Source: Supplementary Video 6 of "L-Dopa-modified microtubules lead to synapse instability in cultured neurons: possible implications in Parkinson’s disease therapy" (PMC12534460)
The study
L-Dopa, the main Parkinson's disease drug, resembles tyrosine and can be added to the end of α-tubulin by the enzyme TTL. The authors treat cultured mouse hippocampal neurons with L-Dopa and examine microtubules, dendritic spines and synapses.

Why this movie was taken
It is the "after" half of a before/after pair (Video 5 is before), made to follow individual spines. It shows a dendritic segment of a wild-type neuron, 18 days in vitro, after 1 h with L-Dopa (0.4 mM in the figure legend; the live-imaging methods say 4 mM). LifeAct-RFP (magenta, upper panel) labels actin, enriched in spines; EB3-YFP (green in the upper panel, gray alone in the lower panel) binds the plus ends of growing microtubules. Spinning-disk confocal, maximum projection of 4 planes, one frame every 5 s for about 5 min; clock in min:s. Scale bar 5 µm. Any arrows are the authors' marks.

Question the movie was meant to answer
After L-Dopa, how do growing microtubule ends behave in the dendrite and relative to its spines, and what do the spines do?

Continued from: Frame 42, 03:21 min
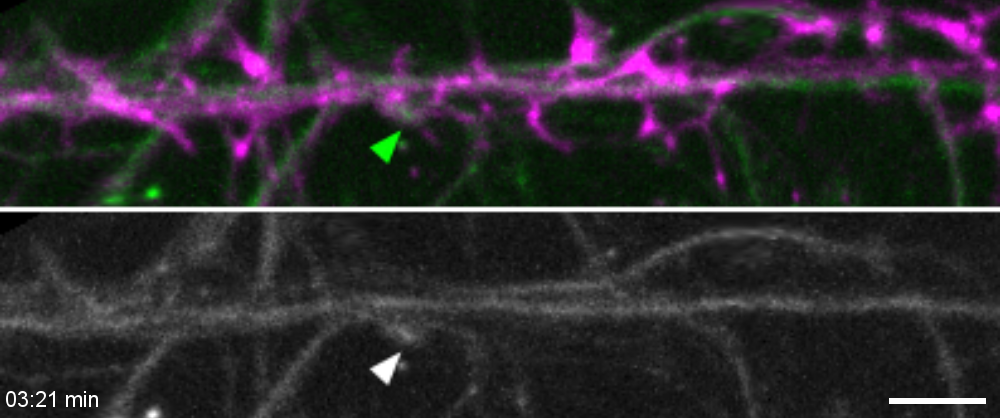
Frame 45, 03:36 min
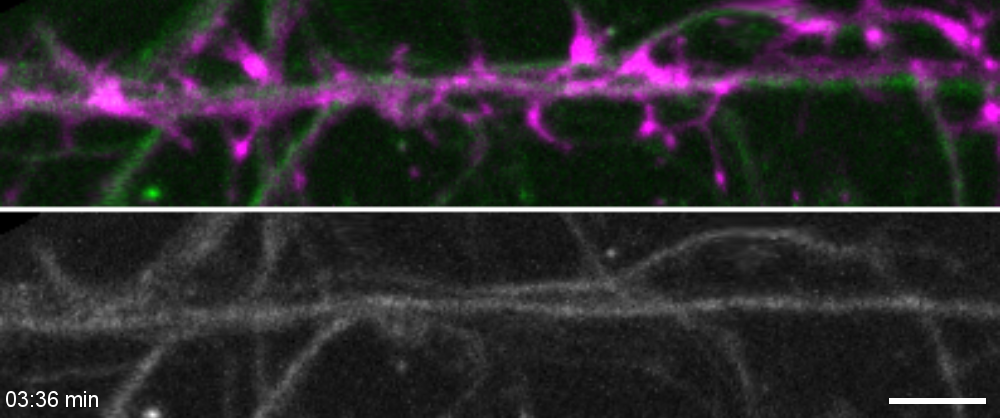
The microtubule end in the marked protrusion keeps growing briefly, then probably stops or leaves focus. Its EB3 streak shortens to a compact comet about 0.8 µm farther out by 03:26 (roughly 0.16 µm/s), near the protrusion's outer margin, so the long streak of 03:21 was temporary. By 03:31 no comet remains, and the authors drop their arrowhead. Loss of the GTP-tubulin cap at the margin would explain this, but EB3 can't show whether the microtubule then shrank.

Diffuse EB3 and LifeAct then fill a broad lobe, and LifeAct is less concentrated near the base by 03:36. A similar spread followed comet loss at 02:22 and 02:47, so the compartment may relax or widen once growth ends, though tilting remains possible.

The comet in the thick neurite moves another 0.7 µm outward by 03:26. An EB3 spot above the dendrite stays put for all 15 s, so it is paused or aggregated rather than growing. The diagonal process again loses LifeAct toward its tip by 03:36 without a visible comet, while the broad-headed spines remain stable.

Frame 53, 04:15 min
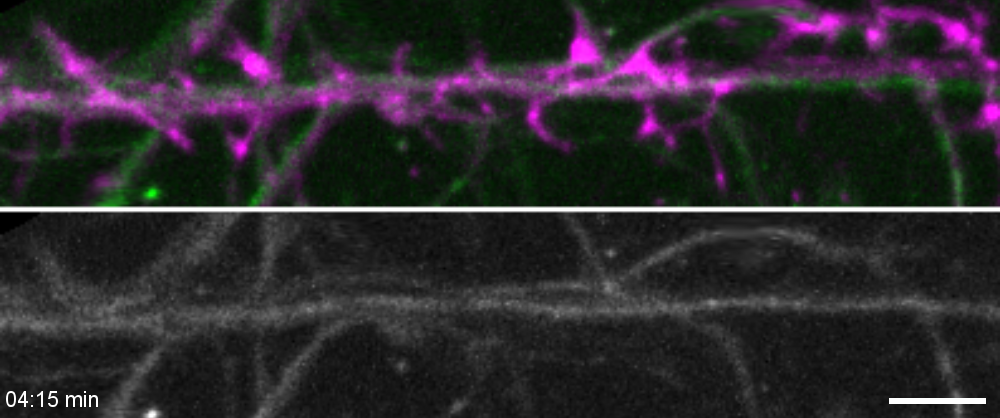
The marked protrusion now goes without a clear microtubule entry. A sharp EB3 spot in the nearby shaft at 03:51 moves about 0.6 µm toward the protrusion's mouth by 03:56, on the approach used at 02:02, then dims there by 04:00; a second spot lies behind it at 03:56. Both are lost by 04:10 and EB3 inside stays diffuse, so this end seems to stop at the mouth. Visits therefore seem to come in bursts, perhaps because entry depends on a transient local track or capture. LifeAct gathers again near the base by 04:15 without a comet, which weakens my idea that its spread and compaction follow microtubule growth.

In the thick neurite above the dendrite, two EB3 spots creep about 0.5 µm outward from 03:41 to 03:51. One then covers about 0.8 µm in 5 s and leaves the field by 04:05, consistent with slow growth or a pause, then faster growth.

The dense LifeAct mass of the diagonal process leaves the shaft: from 03:46 to 04:15 much of it slides about 2.4 µm up the arm that bears the side branch (0.08 µm/s), and the other arm begins to refill. With no comet leading it, moving or turning-over actin, possibly with tilting, explains this better than microtubule entry. The stationary EB3 spot above the dendrite is probably an aggregate. Broad-headed spines remain stable.

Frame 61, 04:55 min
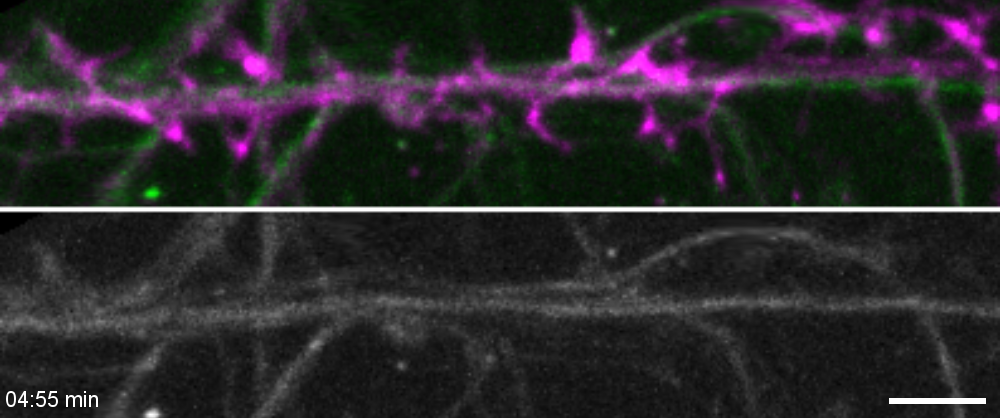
Microtubule growth continues around the dendrite, but the marked protrusion still receives no clear entry. EB3 inside it stays diffuse, apart from a faint condensation near its base at 04:50 that blurs by 04:55. With no track, this is at most a brief arrival, so about 80 s have passed without a distinct comet there, in keeping with visits that come in bursts.

The brightest comet appears by 04:30 at the base of a broad-headed spine, after fainter EB3 signals in the same line at 04:15–04:25. It moves about 0.6, then 0.5 µm by 04:40 (roughly 0.1 µm/s), then disperses into a streak. It runs in a thin EB3-positive strand parallel to the shaft, probably a neurite alongside, so its passing the spine says little about spine entry; the spine's LifeAct head stays unchanged. In the thin curved neurite below, an EB3 spot creeps about 3 µm toward the dendrite over 40 s, probably a slowly, unevenly growing end.

The thin side branch of the diagonal process brightens by 04:20 as the actin mass arrives, forms a bright curved arm at 04:25–04:40 and dims by 04:55, while actin gathers into a compact bead near the process's other tip. With no comet leading these changes, local actin assembly, transport and turnover probably drive them.

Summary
Dendritic spines are shaped by actin, while dynamic microtubules grow mainly in the shaft and only some ends leave it. In other work, EB3 marks the GTP-tubulin cap of a growing end, and its loss marks the end of growth, not shrinkage itself. Here, after L-Dopa, the dendritic shaft is almost silent: only a few short EB3 tracks appear in it over 5 min, whereas in the before movie the same shaft carries about seven times as many comets per frame. Growth continues in neighbouring neurites, mostly at about 0.1–0.2 µm/s with pauses, and in one weakly LifeAct-labelled protrusion. That protrusion is probably visited repeatedly: a first excursion that runs to the tip of its thin extension (00:24–01:03), a brief push (01:38–01:43), the clearest entry (02:02–02:12), then visits at 02:27–02:42, 02:52–03:01 and 03:06–03:26. One more end reaches its mouth at 03:56 and fades, and no clear entry follows to 04:55, although EB3 diffusely fills the protrusion. The small EB3 spot beside it, present throughout, is probably an aggregate. Broad-headed spines persist, while filopodium-like protrusions and the diagonal process redistribute actin within seconds to tens of seconds.

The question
Partly answered. Compared with the same dendrite before L-Dopa, growing ends in the shaft are far fewer, while neurites beside it keep most of theirs; this argues against a simple loss of focus or EB3 signal. Several ends probably enter one protrusion in succession; 02:02–02:12 shows this best, with support at 02:37–02:42 and 03:01–03:26. The authors mark it as spine invasion. In the before movie this site gives rise to a long thin process that comets already travel, so it is probably a branch-like or filopodial process rather than a mature spine, and entry there is not new. Broad-headed spines keep their places and show no clear entry. LifeAct at the entered protrusion's base rises by about 15% at 01:43 and largely holds while the shaft bleaches, but later entries add no clear further gain. One pair without a time or vehicle control cannot assign the loss of shaft comets to L-Dopa; another L-Dopa-treated wild-type dendrite (Video 2) still shows plenty, so light damage or declining health is possible.

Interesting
First, shaft growth nearly stops while neurite growth goes on. A local change in the dendrite's microtubules, perhaps from altered tubulin tails, or damage to this cell could explain it. I am confident of the difference between the two movies and unsure of its cause. Vehicle pairs imaged on the same schedule, TTL-knockout pairs and washout would separate these.

Second, visits cluster before 03:31 and follow similar routes, with one end apparently following another at 03:01–03:06. Six probable visits in 5 min far exceed the roughly 0.4 invasions per spine per hour measured at rest by TIRF imaging of tubulin in hippocampal neurons (PMC3214068), which also suggests a special track or branch rather than an ordinary spine. I am moderately sure of repetition and unsure of mechanism. Faster volumetric imaging with a microtubule-lattice label and a postsynaptic marker, then correlative electron microscopy, could test it.

Third, the diagonal process shifts LifeAct as a travelling mass, about 2.4 µm along one arm between 03:46 and 04:15, after which its side branch brightens, without a leading comet. Actin turnover or transport may drive this independently of microtubules. I am fairly sure of the redistribution, less of its cause, because tilting could contribute. Volumetric imaging with a membrane label, actin photobleaching and low-dose nocodazole would help.

